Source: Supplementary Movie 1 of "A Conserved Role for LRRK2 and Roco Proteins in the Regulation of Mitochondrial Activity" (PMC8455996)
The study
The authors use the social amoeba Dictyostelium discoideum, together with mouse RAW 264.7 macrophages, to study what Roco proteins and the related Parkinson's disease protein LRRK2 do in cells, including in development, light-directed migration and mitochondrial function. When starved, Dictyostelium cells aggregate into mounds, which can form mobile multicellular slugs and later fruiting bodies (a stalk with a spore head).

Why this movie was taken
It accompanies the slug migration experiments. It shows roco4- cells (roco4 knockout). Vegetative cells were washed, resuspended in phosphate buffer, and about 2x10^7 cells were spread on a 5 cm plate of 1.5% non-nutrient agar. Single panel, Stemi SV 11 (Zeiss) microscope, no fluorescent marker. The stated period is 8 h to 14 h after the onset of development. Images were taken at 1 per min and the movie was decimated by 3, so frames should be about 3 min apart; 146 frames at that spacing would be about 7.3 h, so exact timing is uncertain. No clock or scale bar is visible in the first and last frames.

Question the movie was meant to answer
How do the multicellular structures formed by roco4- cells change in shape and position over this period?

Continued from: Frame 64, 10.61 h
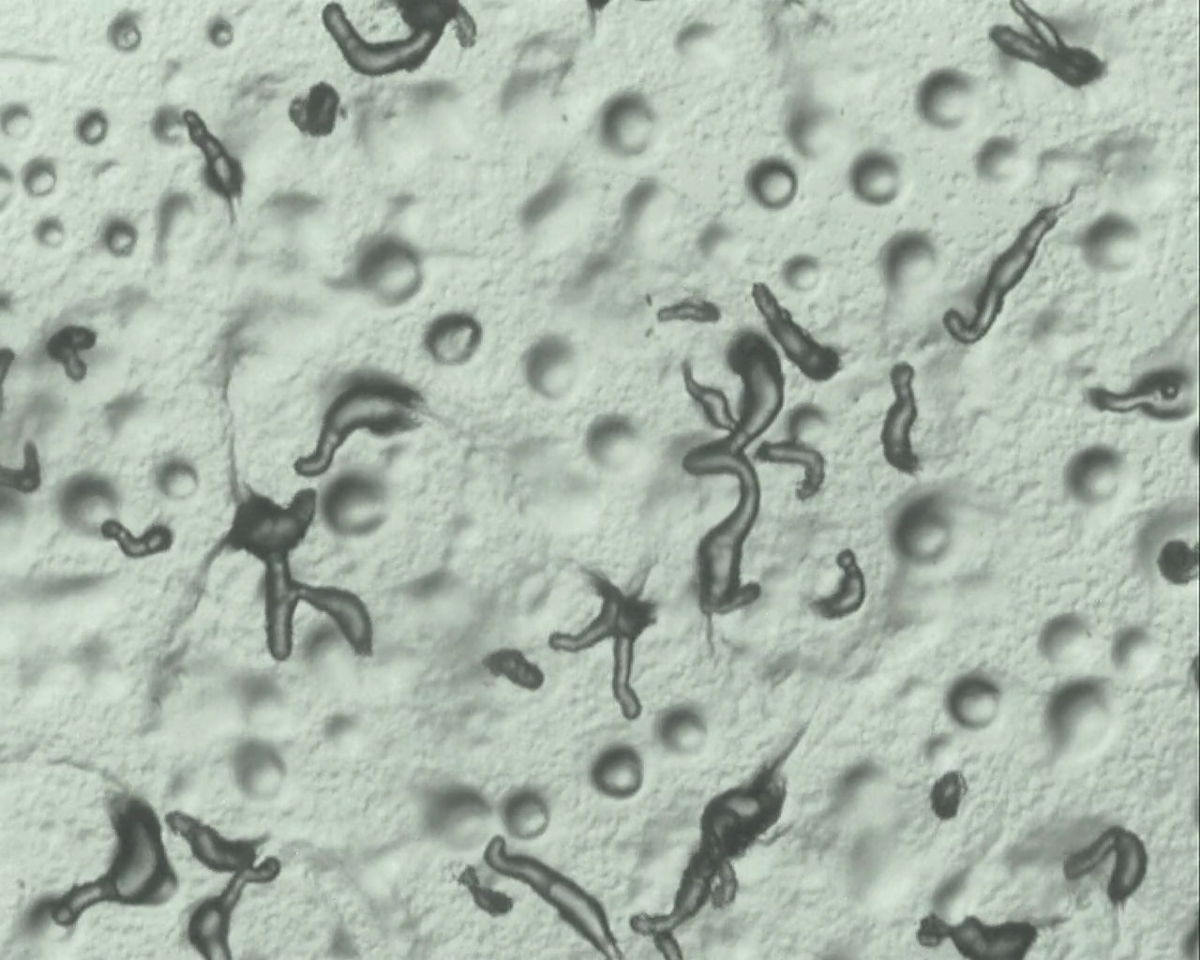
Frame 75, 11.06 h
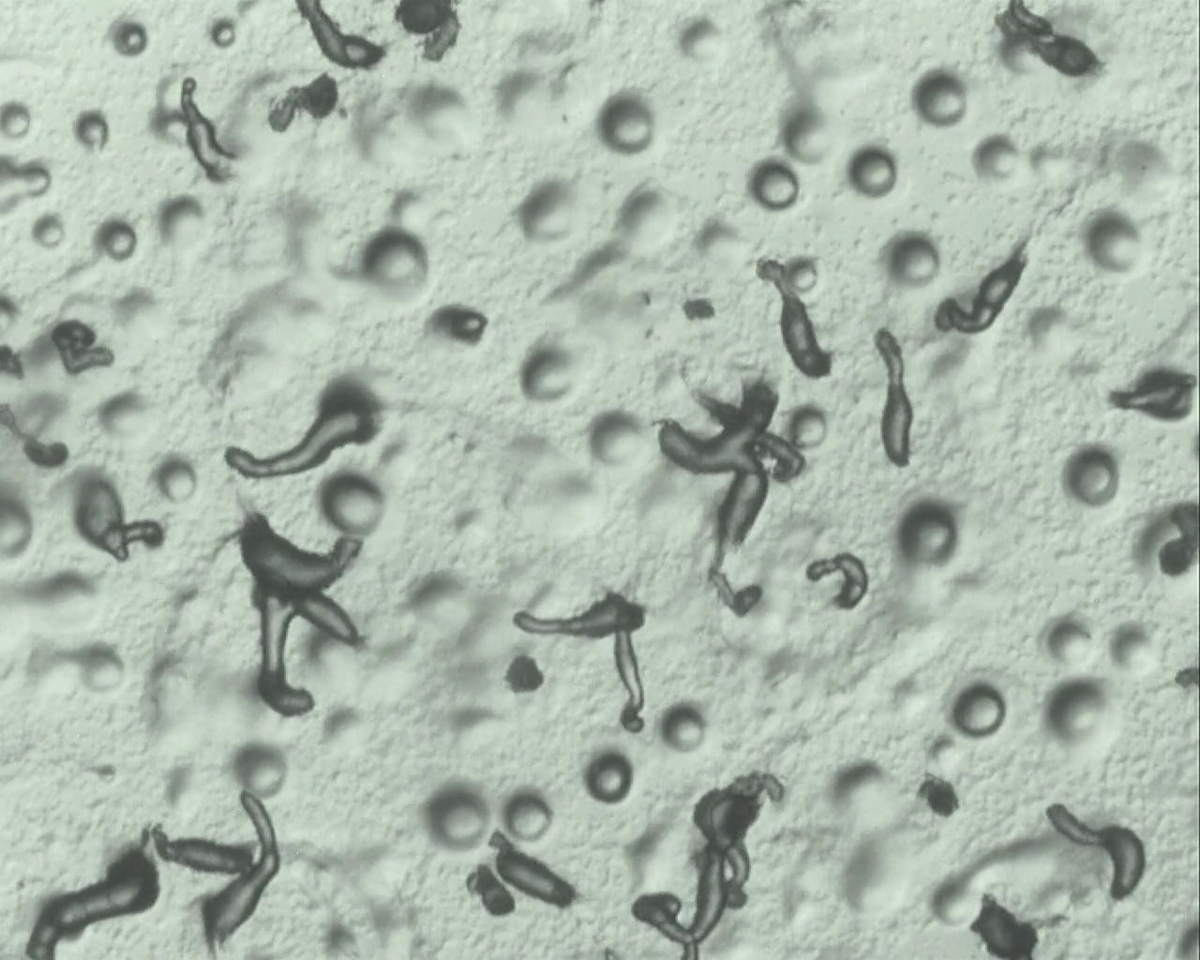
Branched roco4- slugs are dividing their cells unequally among competing tips. In the left-hand cluster, the lower arm lengthens and hooks sideways. Its tip turns thick and dark at about 10.9 h as it reaches a blurred body, while the stretch behind it thins and pales; it may be gathering its own cells, taking up that body's, or both. Yet the old stub lengthens too and the main mass stretches toward it, so this tip has not been suppressed. The main mass closes on the junction while the hooked slug thins and shortens, making cell transfer plausible again, though unproven.

The star-shaped cluster moves mostly into its leftward arm, and the downward arm becomes a narrow, pale strand. In the central collision, the sideways front thickens as the lower slug's rear withdraws. A pale strand stays behind, joined to the small mound it had touched, which remains a separate dark lobe.

Fusion with bodies outside the sharp plane is now likely. At left, a small slug touches a large blurred round body at about 10.6 h; the two join, the blurred body draws in and sharpens, and a new front grows from the junction by about 11.0 h. Farther toward the centre, a round body stationary since 8.5 h loses its bright centre and becomes a pointed one without visible contact, so late polarisation continues. Elsewhere, several slugs shorten and become compact and dark.

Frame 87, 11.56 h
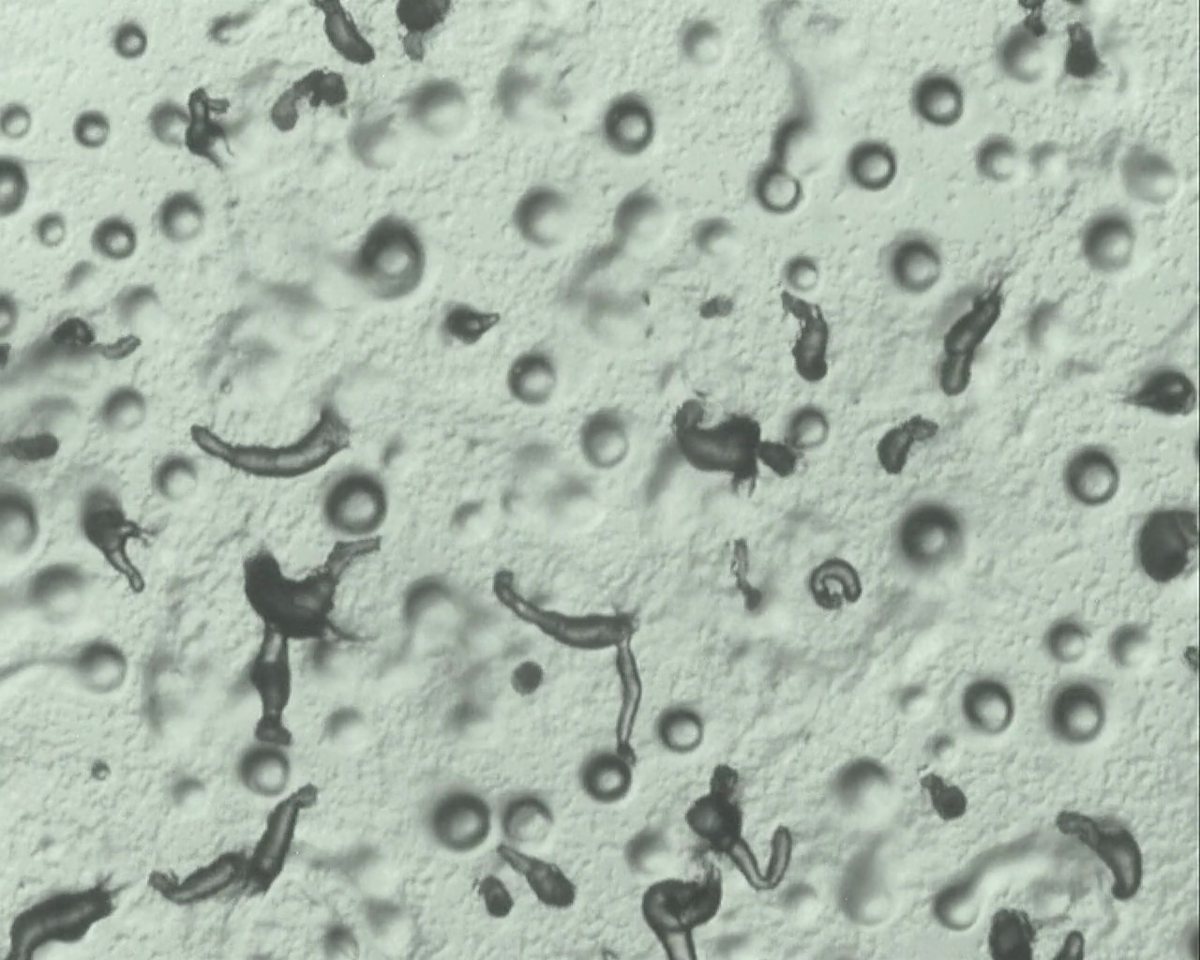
The roco4- clusters are now consolidating, with cells leaving some arms and gathering in fewer, thicker bodies. In the left-hand cluster, the hooked slug shortens steadily into the main mass until only frayed strands remain, while that mass darkens and thickens; this makes cell transfer, and probably true fusion, the best reading. The old stub looks pale and thin but keeps lengthening past the nearby disc, so it is still a competing front. The lower arm straightens and advances, keeping its own tip.

In the central collision, the lower slug is drawn up into the compact body, and its pale strand and the adjoining small mound are left isolated on the agar. The lower-centre cluster instead separates into two bodies, so contact need not lead to fusion. At left, the formerly blurred body and the small slug become one dark body: the slug's old rear drains to frayed strands while the new front lengthens.

Free slugs still migrate, often shortening as their rears catch up. Sharp, stationary discs with a bright centre have increased from about ten at 10.7 h to more than twenty. Some connect to blurred columns, supporting upright or leaning fingers, though not proving culmination. The agar texture also sharpens throughout, so a slow focus change may add to this rise.

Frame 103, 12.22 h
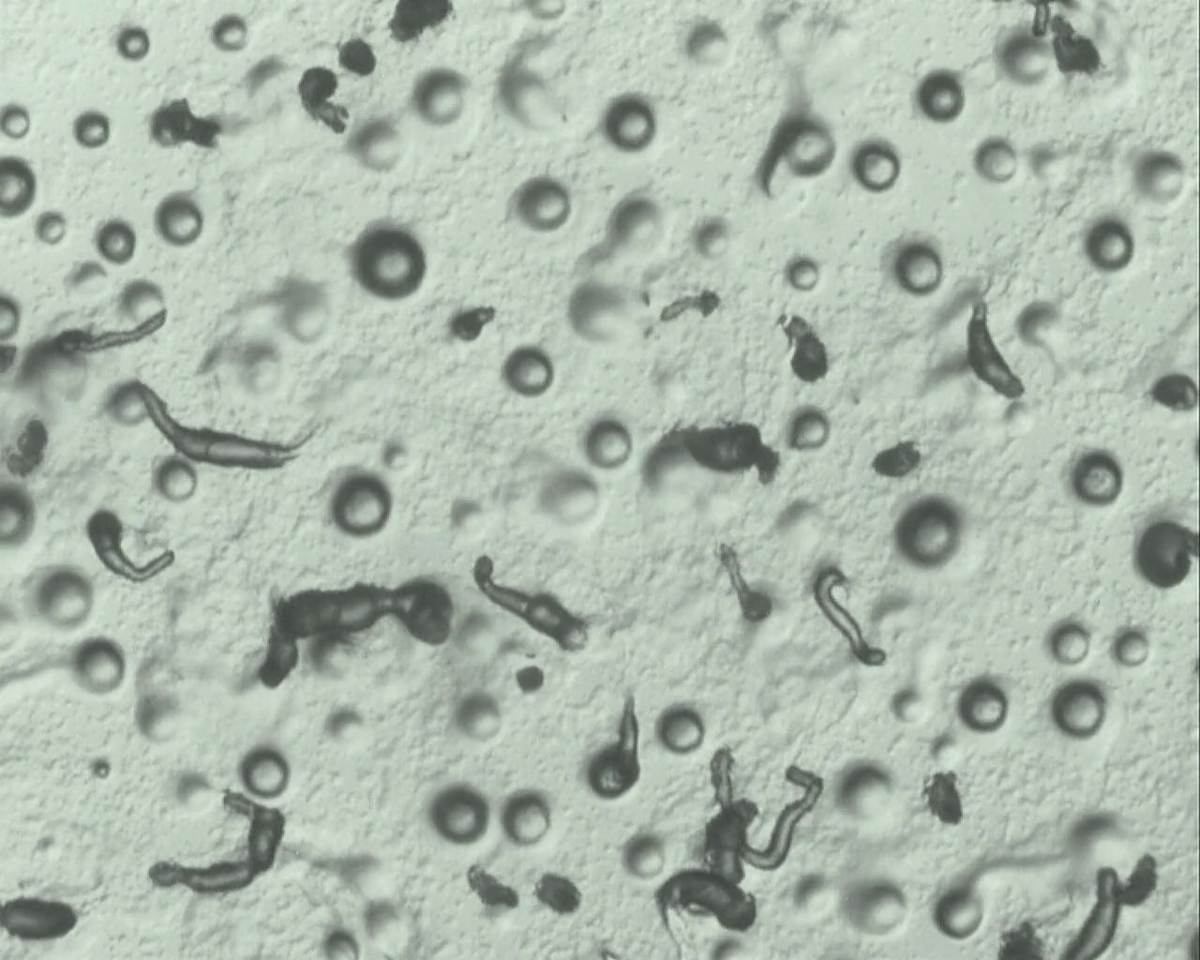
The left-hand roco4- cluster has shifted its cells toward the old stub, which probably gains a whole second body. The stub thickens by 11.7 h and advances as a narrow neck to a blurred round body that had been visible there since about 10.9 h. They touch at about 11.8 h; a ring forms at the contact, and by about 12.1 h the blurred body has become a dark, sharply outlined bulb on the neck. Fusion therefore explains the bulb better than swelling or lifting of the stub's own tip. The opposite lower arm meanwhile collapses toward the main mass, perhaps because its cells follow the stronger tip.

The long central slug breaks from the thin slug behind it at about 11.8 h. At its other end that thin slug touches a disc that has stood there since before 10.6 h. Its free end then shortens toward the disc, which loses its bright centre and darkens by 12.2 h, so the two are probably merging. These events argue that at least some discs and blurred bodies are made of cells.

Migration continues elsewhere: the small curled slug straightens and crawls off, so its curling was reversible. Sharp discs now number nearly forty. Several small bodies remain compact, and no stalk or spore head is identifiable.

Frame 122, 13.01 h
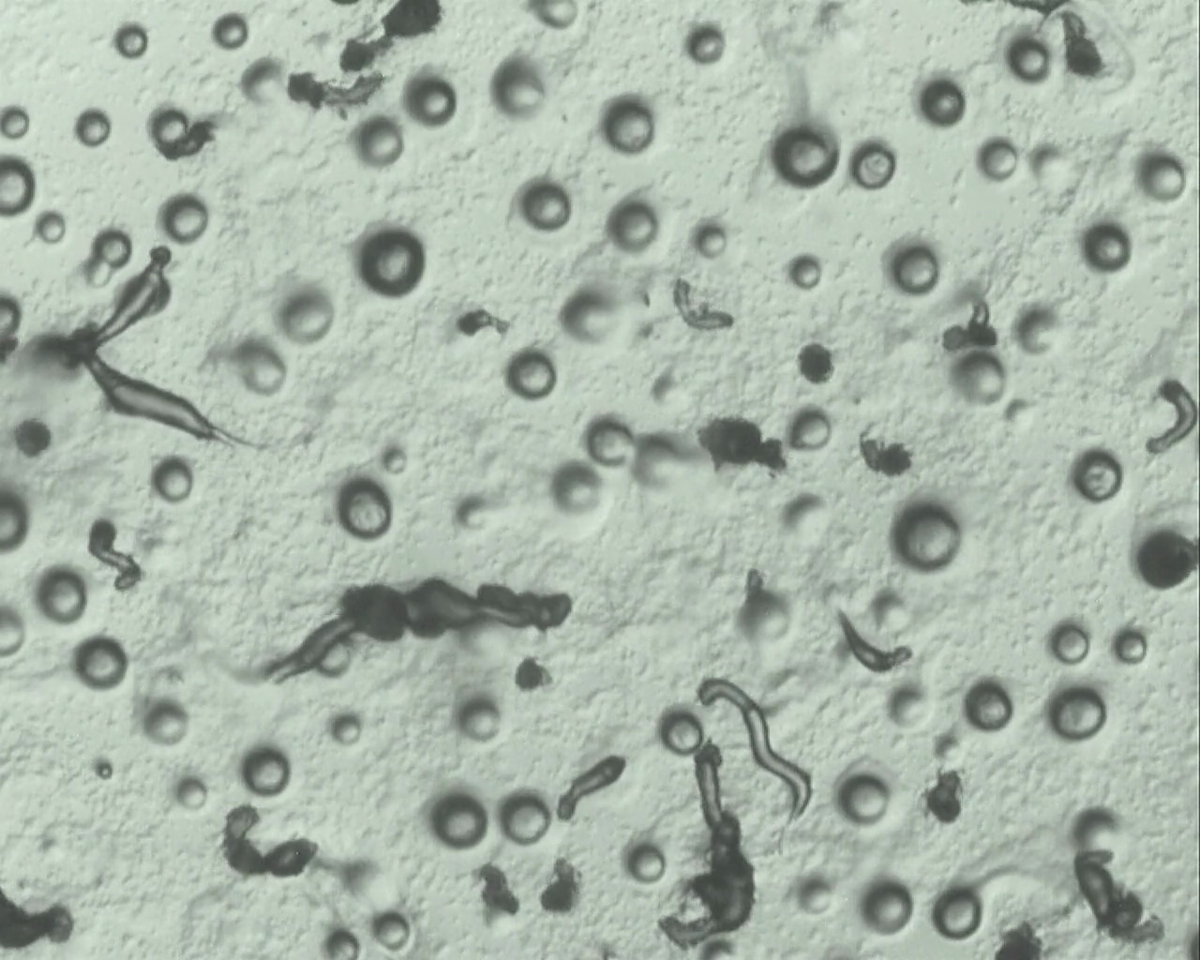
More round bodies come into sharp view while crawling roco4- slugs absorb others. Sharp stationary discs rise from nearly 40 to over 50, many where blurred columns had been. They are probably fingers standing or leaning out of the slugs' plane, but no stalk or spore head is identifiable. At upper right, a slug's round dark front thins to lobed remnants and exposes a disc where a blurred column had pointed; the slug may have risen or simply covered that body. A neighbouring slug becomes compact and opaque by about 12.7 h, without a disc's bright centre, so contraction alone need not mean rising.

At lower centre, the darkened disc and the thin slug that joined it are one flat, crawling slug by about 12.7 h, so a disc is not committed to stay upright. At left, another slug's tip swells over a blurred disc and advances again once the disc has disappeared, probably a further fusion.

In the left-hand cluster, the bulb broadens into the main mass by 12.5 h and a thin front extends from it, meeting the neighbouring slug by about 12.8 h. That slug's free arm shortens, so its cells may be merging. The opposite arm's end stays fixed as the mass moves away, so it is now a stretched rear. In the lower-centre cluster, the hooked slug detaches while the remaining bodies consolidate.

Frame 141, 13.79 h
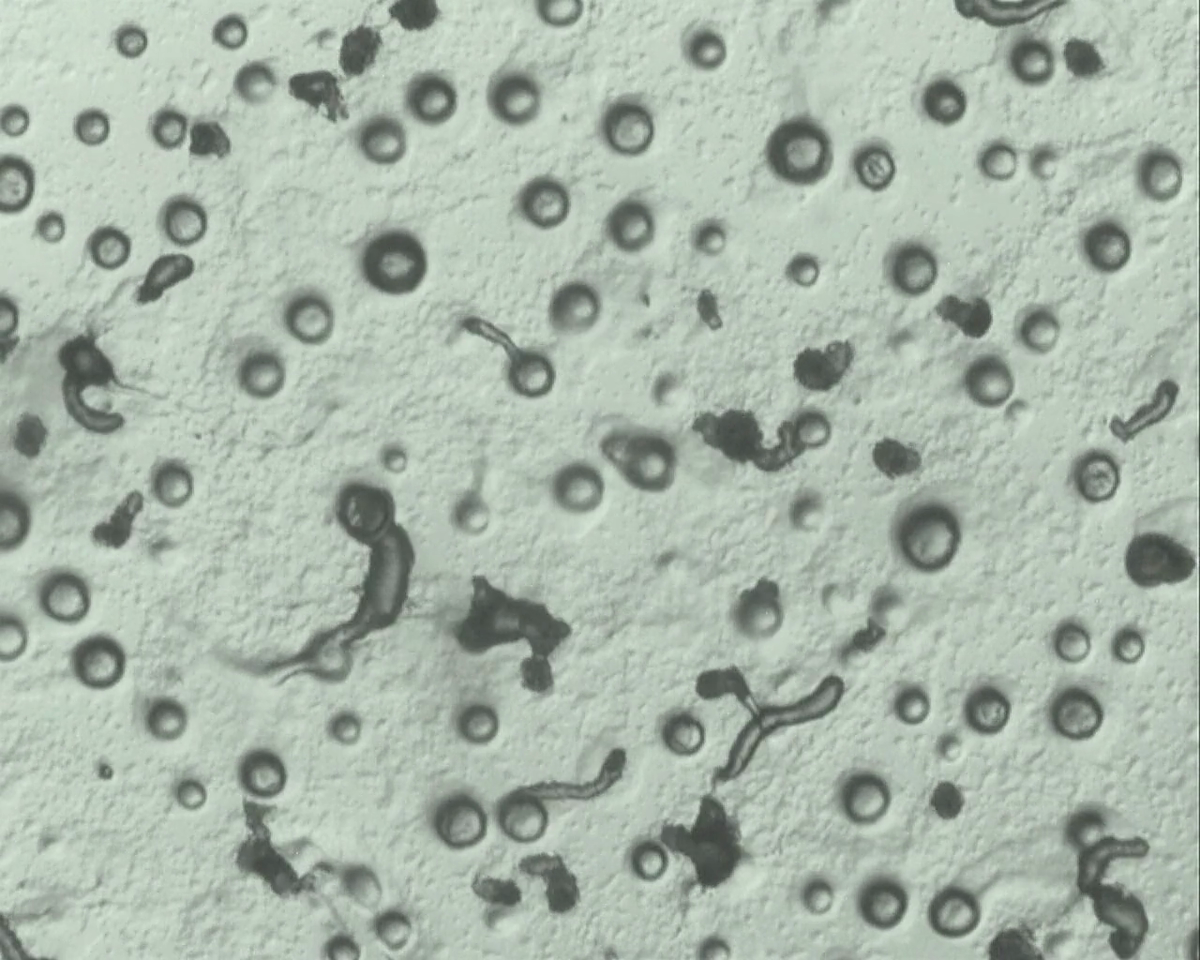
The roco4- population now contains two groups: upright-looking discs that stay put, and slugs that still crawl, split and run into them. Most discs hold their size and position while several blurred ones sharpen, as expected of anchored fingers straightening or changing height. No spore head is clearly identifiable.

Large bodies keep dividing between competing fronts. The long mass left of centre necks in two by about 13.4 h. Its left part turns sharply and reaches a disc by 13.67 h, while its right part contracts and joins a small neighbour. The split runs through the old mass rather than at its junction with the slug it had met, so that merging has lasted. At left, the V-shaped body also splits and its junction sends out a new hooked lobe. At lower centre, a slug grows out of its dark mass and its tip meets the trailing end of the hooked slug at about 13.4 h. Its rear comes free by about 13.75 h, leaving a Y-shaped body joined by a pale strand.

At least four fronts contact discs. An arm of the lower-centre mass passes over one and withdraws, leaving it unchanged. Cells in the discs may attract slugs, perhaps with cAMP, but crowding could produce chance contacts, and brief overlap is hard to tell from fusion.

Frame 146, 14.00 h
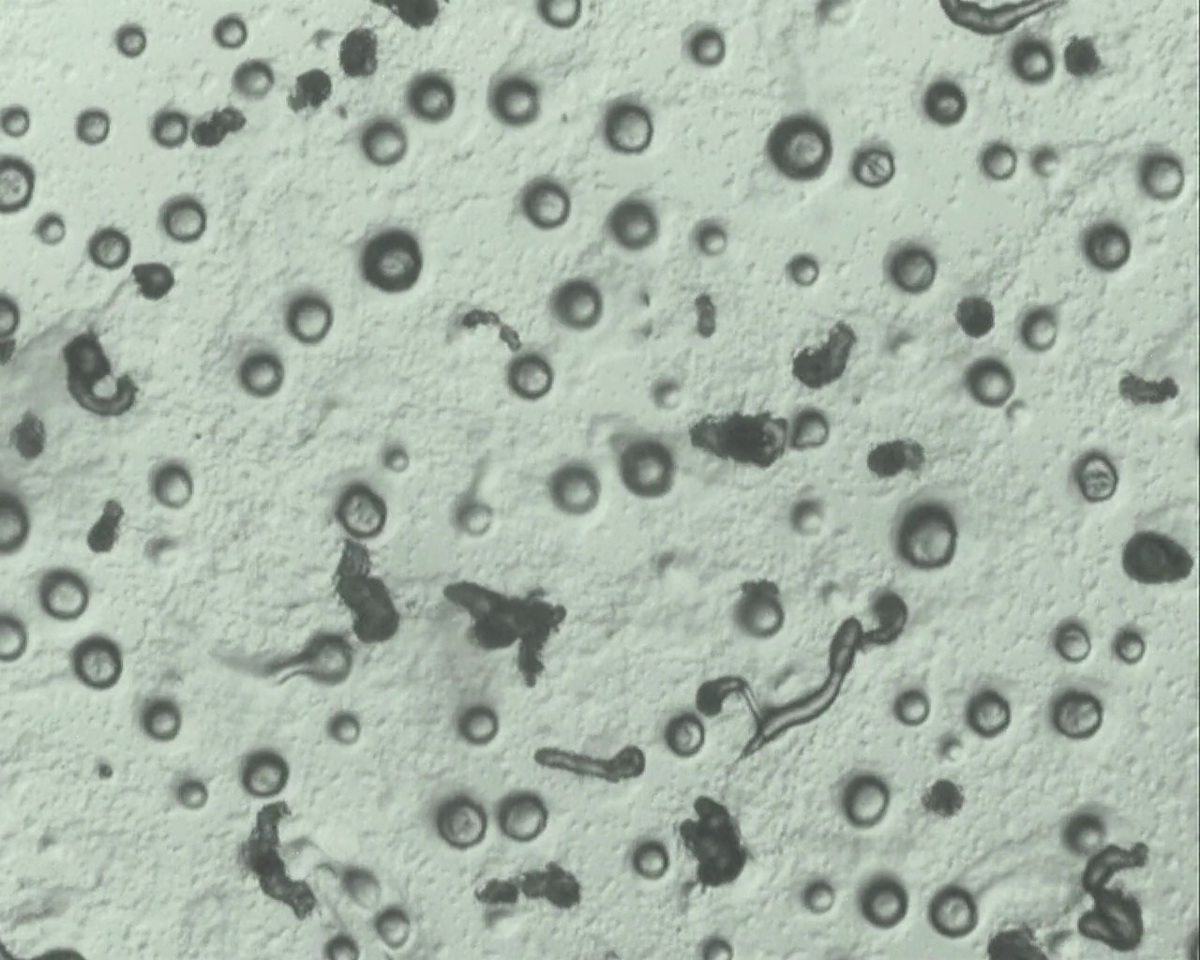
Most contacts between crawling roco4- slugs and upright-looking discs are now coming apart, so touching a sharp disc at this stage usually does not mean lasting fusion. The large slug left of centre narrows beside its disc by 13.96 h and is separate at 14.00 h, leaving the disc little changed; overlap or adhesion explains that contact better than lasting cell transfer. The lower-centre slug swings clear of its disc, and the tiny slug near the upper centre thins and breaks into beads just short of its disc, probably because too few cells remain to hold it together.

The Y-shaped body is the exception: its long front extends steadily to a small body and now forms one chain with it, while its lower arm thins as cells probably move forward. Only a pale strand still ties it to the hooked slug.

Several small slugs contract into dark, compact bodies, perhaps pausing or beginning to rise. Many of these shifts concentrate in the last step, which shows about one and a half times the usual frame-to-frame change, so a recording gap could exaggerate their speed. The discs persist without an identifiable spore head. Roco4- mounds therefore polarise and migrate, but this movie neither shows completed fruiting nor compares them with wild type.

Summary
Starved roco4- amoebae had already gathered into separate mounds by 8.00 h. In Dictyostelium generally, a prestalk tip then organises the body behind it, and cells crawl forward together inside a slime sheath. Here the mounds polarised and elongated: about a quarter were more than twice as long as wide at 8.6 h, most by 9.0-9.5 h. Fronts first outran the rears; the rears then caught up, leaving trails by 9.5 h. Slugs headed in different directions, and late mounds kept breaking symmetry until about 11 h. From about 9.5 h collisions became frequent, producing branched bodies whose cells were redistributed among competing fronts; some merged, others separated. Meanwhile blurred bodies outside the slugs' plane appeared and sharpened into stationary discs: about 10 at 10.7 h, nearly 40 at 12.2 h and about 60 at 14 h. From about 10.6 h several crawling slugs fused with such bodies. I read many discs as fingers seen end-on. Remaining slugs shortened, split, turned or became compact, and a few still crawled at 14.00 h. No spore head was identifiable, so completed fruiting was not shown.

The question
The movie answers the question partly. Shape is clear: oval mounds (8.00 h; median length about 1.4 times width) become tapered slugs (9.49 h; about 2.5 times), then branched or compact bodies (10.61 and 12.22 h), with many discs present at the end (14.00 h). Position is also clear for individual slugs, which advance and draw in their rears between 9.0 and 9.9 h, so roco4 is not strictly required for polarity or migration. Later tracking is weakened by collisions, splitting and overlap. Without a scale bar or certain frame timing, speeds are unreliable. Without wild type, the movie cannot show whether migration is impaired, and without side views the late round structures remain uncertain.

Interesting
Slugs can take up bodies lying outside their plane. In the left-hand cluster the old stub touched a blurred round body at 11.8 h; this became a bulb on the stub by 12.1 h, and a new front grew from the joined mass by 12.5 h while the opposite arm collapsed. The apparent shift of tip dominance may therefore come from the added cells or a second tip, rather than weak tip inhibition. Track prestalk and cAMP reporters in wild-type and roco4- slugs after staged contacts.

Contact has mixed outcomes. Several blurred bodies, and one sharp disc touched from about 11.5 h, merged with slugs, whereas most sharp discs touched after 13 h were left unchanged. Sheath age or strength, or a difference in height, may decide this. I am fairly sure that outcomes differ, less sure of the cause. Mix differently labelled populations and image exchange in three dimensions.

The final discs outnumber the roughly 35 conspicuous starting mounds, although slugs remain. Most appear where no sharp slug had settled, so they were probably raised, or in another layer, all along; a slow focus change may also help reveal them. Most discs tracked from 11 h keep their size or shrink slightly, which is unlike growing droplets, and at least one became part of a crawling slug, so some are certainly cellular. Side-view or confocal imaging, with a cellulose stain, would identify them and test for stalks.

